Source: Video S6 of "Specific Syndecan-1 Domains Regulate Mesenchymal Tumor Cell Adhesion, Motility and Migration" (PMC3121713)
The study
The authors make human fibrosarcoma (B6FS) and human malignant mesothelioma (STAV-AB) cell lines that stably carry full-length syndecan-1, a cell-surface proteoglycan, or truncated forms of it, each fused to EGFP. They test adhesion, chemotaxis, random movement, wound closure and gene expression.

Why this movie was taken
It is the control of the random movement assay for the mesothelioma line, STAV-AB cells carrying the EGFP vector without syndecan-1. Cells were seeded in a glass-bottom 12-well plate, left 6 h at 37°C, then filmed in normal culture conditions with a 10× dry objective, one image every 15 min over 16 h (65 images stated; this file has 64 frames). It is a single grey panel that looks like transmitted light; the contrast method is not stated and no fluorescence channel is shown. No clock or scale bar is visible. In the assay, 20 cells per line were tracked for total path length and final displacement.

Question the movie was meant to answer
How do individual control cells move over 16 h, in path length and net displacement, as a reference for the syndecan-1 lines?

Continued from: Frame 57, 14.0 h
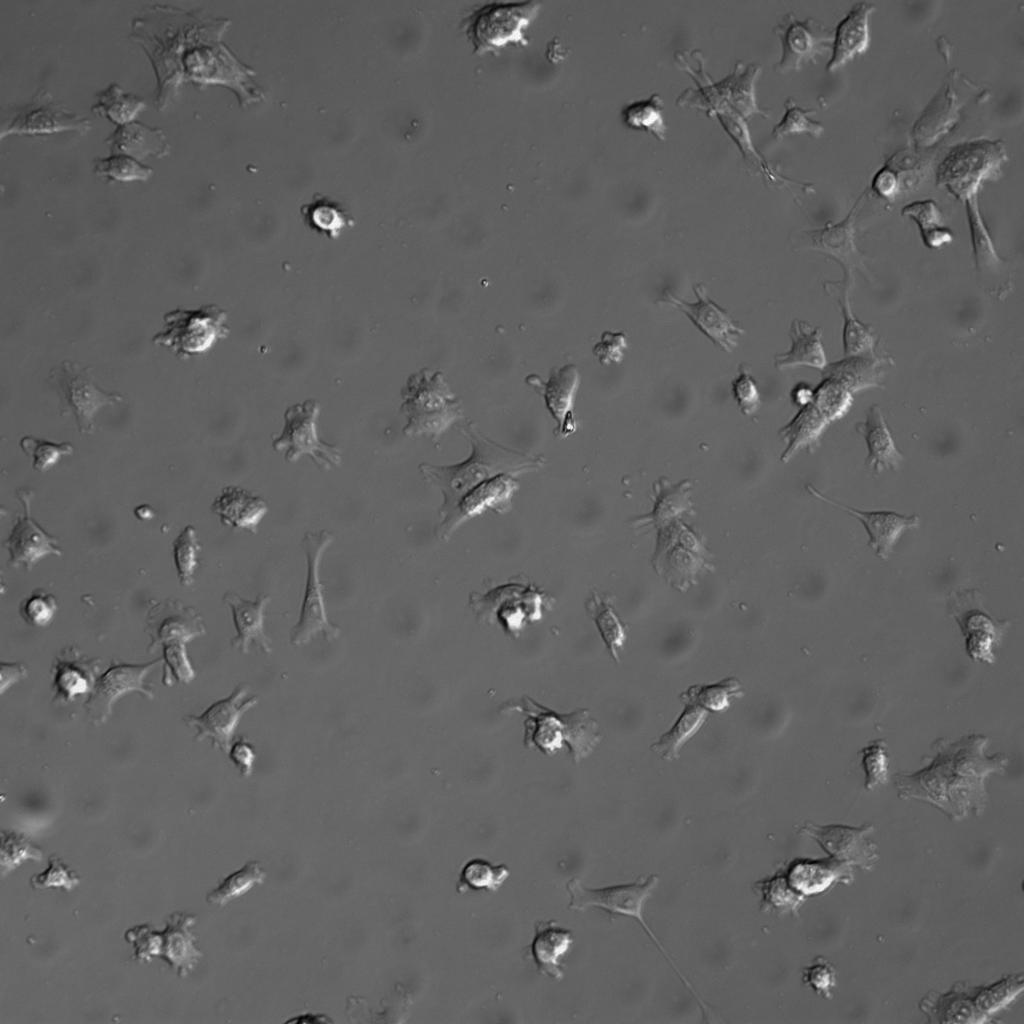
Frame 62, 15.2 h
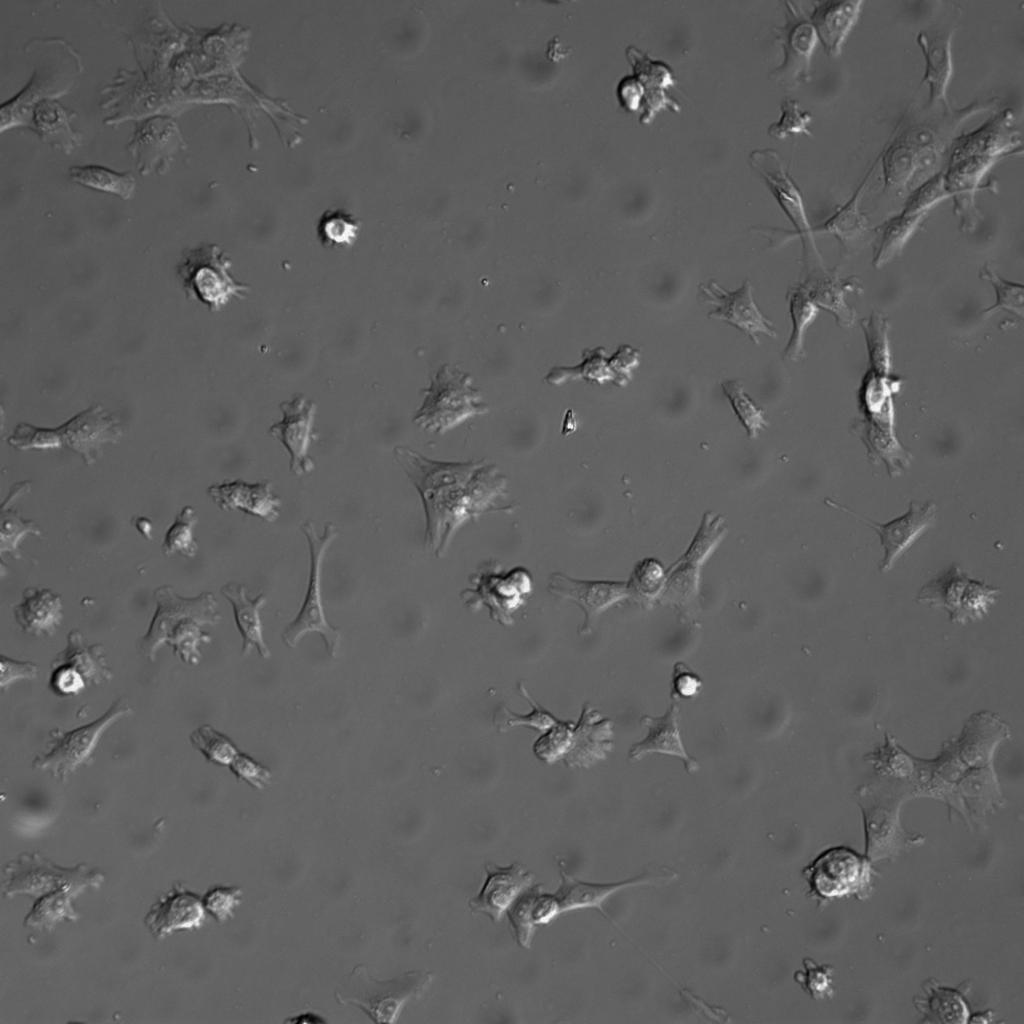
Contact is now gathering many cells into chains and patches, but tension inside them still undoes their shape quickly. Right of centre, a spindle shortens by 14.2 h, spreads into a triangle and advances until it meets a group of three or so broad, thin cells, probably including the daughters of the recent division. The group's upper member stays stretched until 15.0 h, then by 15.2 h is a small round body at the junction. Its far adhesions probably failed and actomyosin recoiled it. Near the top, a ragged cell likewise collapses onto a round neighbour once its spindle partner leaves.

At lower left, two adjoining bodies at 14.5 h look like daughters, but they are a retracting cell and the round cell already beside it.

The bottom-centre cell extends away from its held foot, leaving it as a splinter on a faint thread, while its former partner rejoins it.

One left-of-centre spindle barely moves, both ends holding. The upper-right two-lobed cell respreads among neighbours, leaving division unproven.

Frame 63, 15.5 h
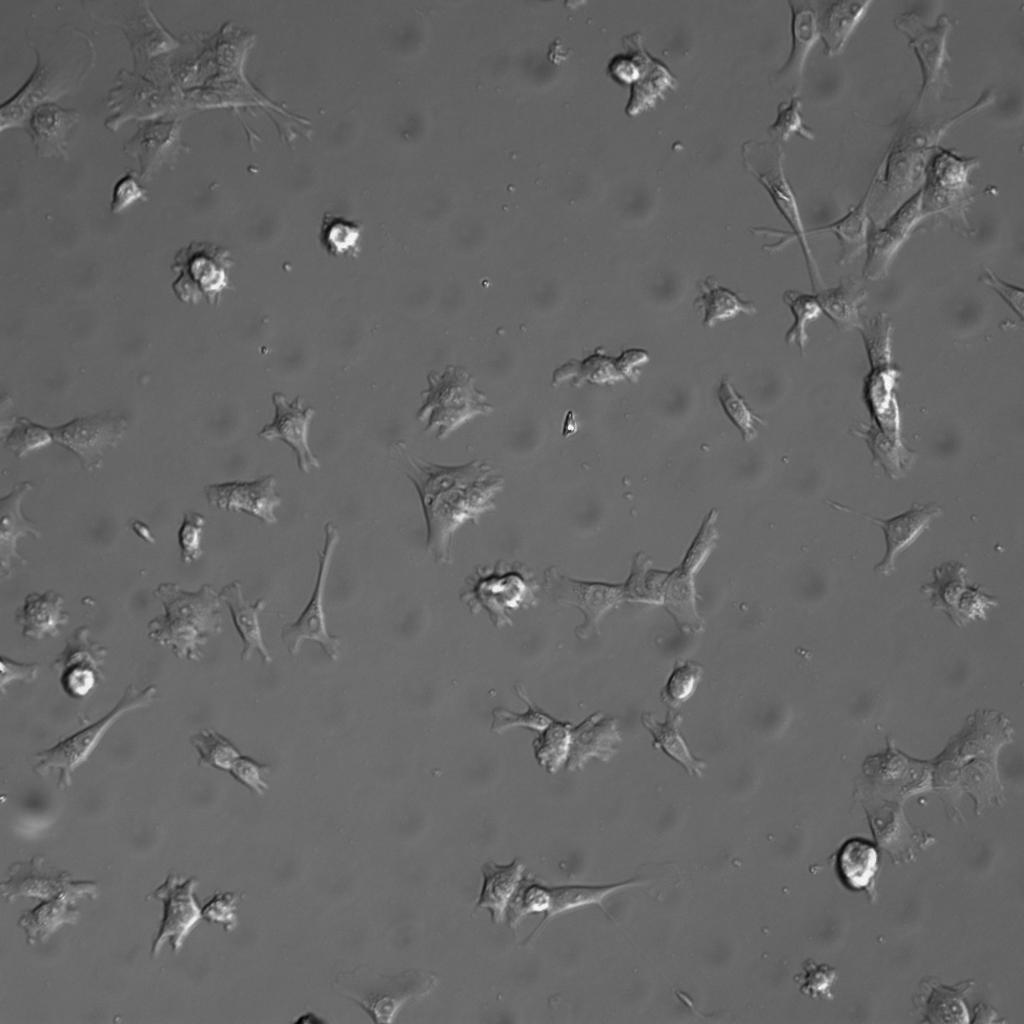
Recoil inside the chains turns out to be brief: both cells that had collapsed by 15.2 h respread within one 15-minute interval. The small round body at the right-of-centre junction is now a flat, angular cell with a new upward point, and the ragged cell near the top broadens again beside its round neighbour. Such quick recovery suggests that lost tension and adhesion, rather than injury, rounded them, and that actin-driven protrusion soon rebuilt footing.

Others contract meanwhile. An oval cell at upper left draws up into a compact body against its neighbour, and a member of the upper-right chain gathers in. The large ragged outline at lower right, where a round cell has lain on a ragged one since about 12 h, becomes smooth and strongly rounded, from loss of adhesion or early mitosis in one of them.

Below the chain, the triangular cell swings into a spindle as its round neighbour starts to flatten. The bottom-centre thread is no longer traceable and its splinter is smaller, so the link has probably given way, yet the cell gains no obvious ground.

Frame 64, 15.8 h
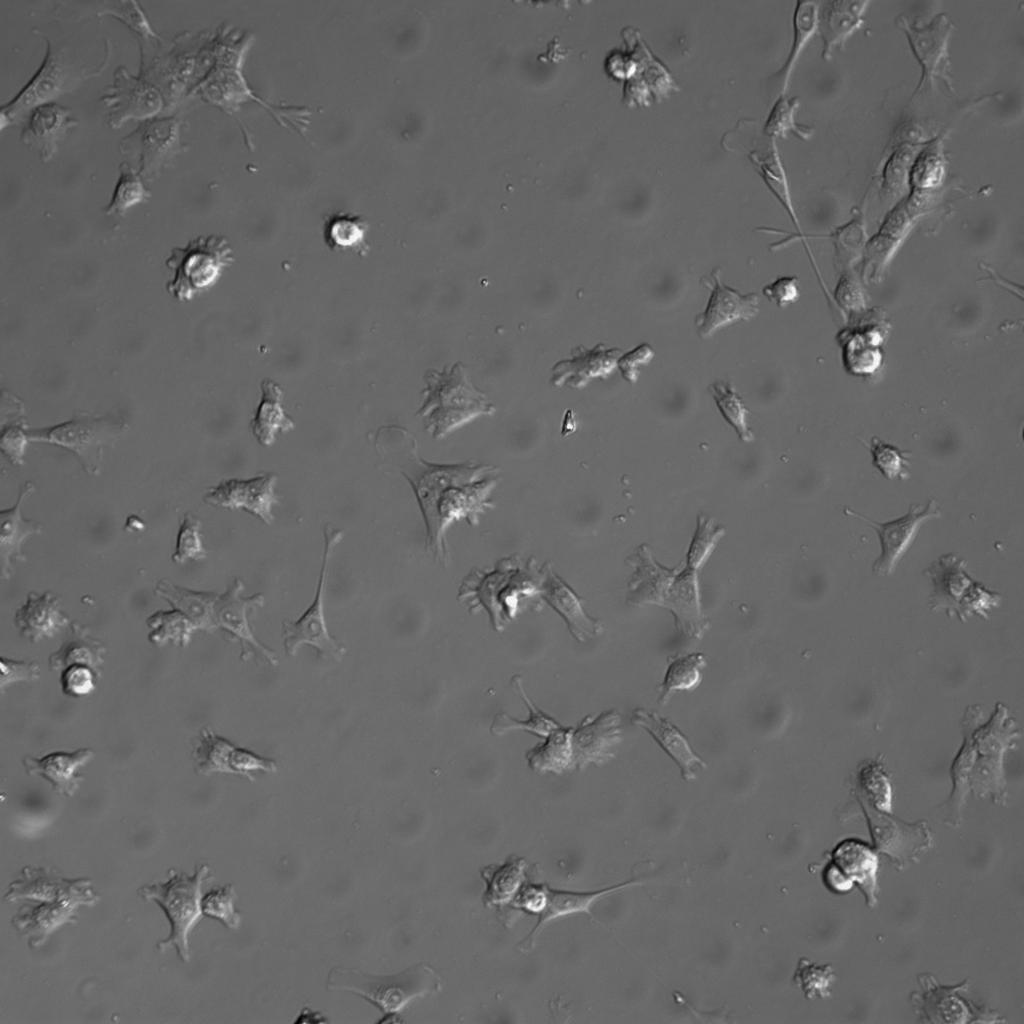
The chains are coming apart faster than crawling built them, and cells recoil toward whichever end still holds. In the right-hand chain, the long bright pair shortens within 15 minutes into two rounded lobes against the neighbour above, while the cell below stays near its place, now detached and compact. Right of centre, the thin outer member lets go of its partners and draws back beside the bright ragged cell. At lower right, a bridge parts and its cell gathers in on one side. Actomyosin tension probably outlasted the weakest contact or adhesion each time.

The long spindle at lower left likewise loses one end and shortens onto the other, showing that recoil needs no neighbour.

The strongly rounded outline at lower right now bears a smaller round lobe. Two cells have overlapped there for hours, so the second cell reappearing is the simplest explanation; unequal cleavage or a large bleb remains possible.

Such recoils add path length, but much of it reflects released tension rather than persistent crawling.

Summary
STAV-AB cells crawl by actin-driven protrusion, integrin-type adhesion and actomyosin contraction. Here the cells cycle through these steps without keeping one direction. At 0 h most are compact and ragged. Delayed spreading continues (smooth cells flatten by 4.5 h, others by 8.5 h), and by 15.8 h most are flat, angular or elongated. Cell-covered area grows by nearly half between 6 h and the end.

Travel is repeatedly limited at the rear: feet hold, tails thin into threads, and release usually ends in contraction and respreading on a new axis (1.5, 6.2 and 8.2 h). Some cells do crawl steadily for an hour or two (5.8–6.8 h, 9.5–10.5 h).

Contacts sometimes polarise cells and often let them pass or overlap, so many two-bodied outlines are two cells, not divisions. From about 14 h cells gather into chains and patches; some recoil or separate by 15.8 h, though others remain.

Smooth rounding followed by two matched bodies makes divisions probable at 4.0–4.5, 7.0–7.5, 9.8–10.2 and 11.8–12.2 h, with three more at 12.2–13.2 h. Adhesion, tension and actin regulation are inferred from shape, since none was labelled.

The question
The movie answers partly. Control cells move individually and mostly with low persistence: path builds up through repeated extension, recoil and turning. Following about 35 mostly isolated outlines for 8 h each, corrected for drift, gives a median path near six round-cell diameters but a net displacement near two (middle half about 1.3–2.9), so net is roughly 0.4 of path. The isolated spindle gains less than one diameter net from 1.5 to 8.5 h. Persistence varies: one upper-right cell advances about a body length at 5.8–6.8 h, and another crawls away from its former partner by as much at 9.5–10.5 h.

With no scale, I cannot give micrometres or speeds, and a few outlines were small clumps. Without the syndecan-1 lines, no effect of the protein can be judged. Tracks need correcting for field drift of about two diameters, nearly all between 1 and 4.5 h, as fixed debris shows. Ongoing spreading, divisions, passive shifts and late chains also mix into the measurement.

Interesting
1. The foot of a stretched cell stays tethered by a thread until about 5.0 h, is free from 5.2 h, and can be followed to 15.8 h, still changing shape. It ends about two cell diameters from where it came free. It may be an anucleate fragment with working actin. Activity and identity are fairly sure, absence of a nucleus is not. Test with nuclear dye, a live actin marker and blebbistatin.

2. Two smooth round cells shift about three diameters with no visible front and then become two bodies beside neighbours (9.8–10.2 and 12.5–13.2 h). They are probably mitotic cells on weakened adhesions, rolling, drifting or, in the second case, guided by a retraction fibre. This would inflate path length. Moderately sure. Test with faster imaging, a chromosome marker, and still versus gently flowing medium.

3. An upper-right body, already rounded and dark-rimmed on a spread cell at 5.8 h, becomes a sphere by 8.5 h, stays uncleaved to 11.5 h, then flattens by 12.2 h. It could be a cell riding on or briefly enclosed by a neighbour, a failed mitosis, or simply poor adhesion; riding fits best. Low certainty. Test with confocal stacks of membrane-labelled, two-colour mixed cells and a chromosome marker.

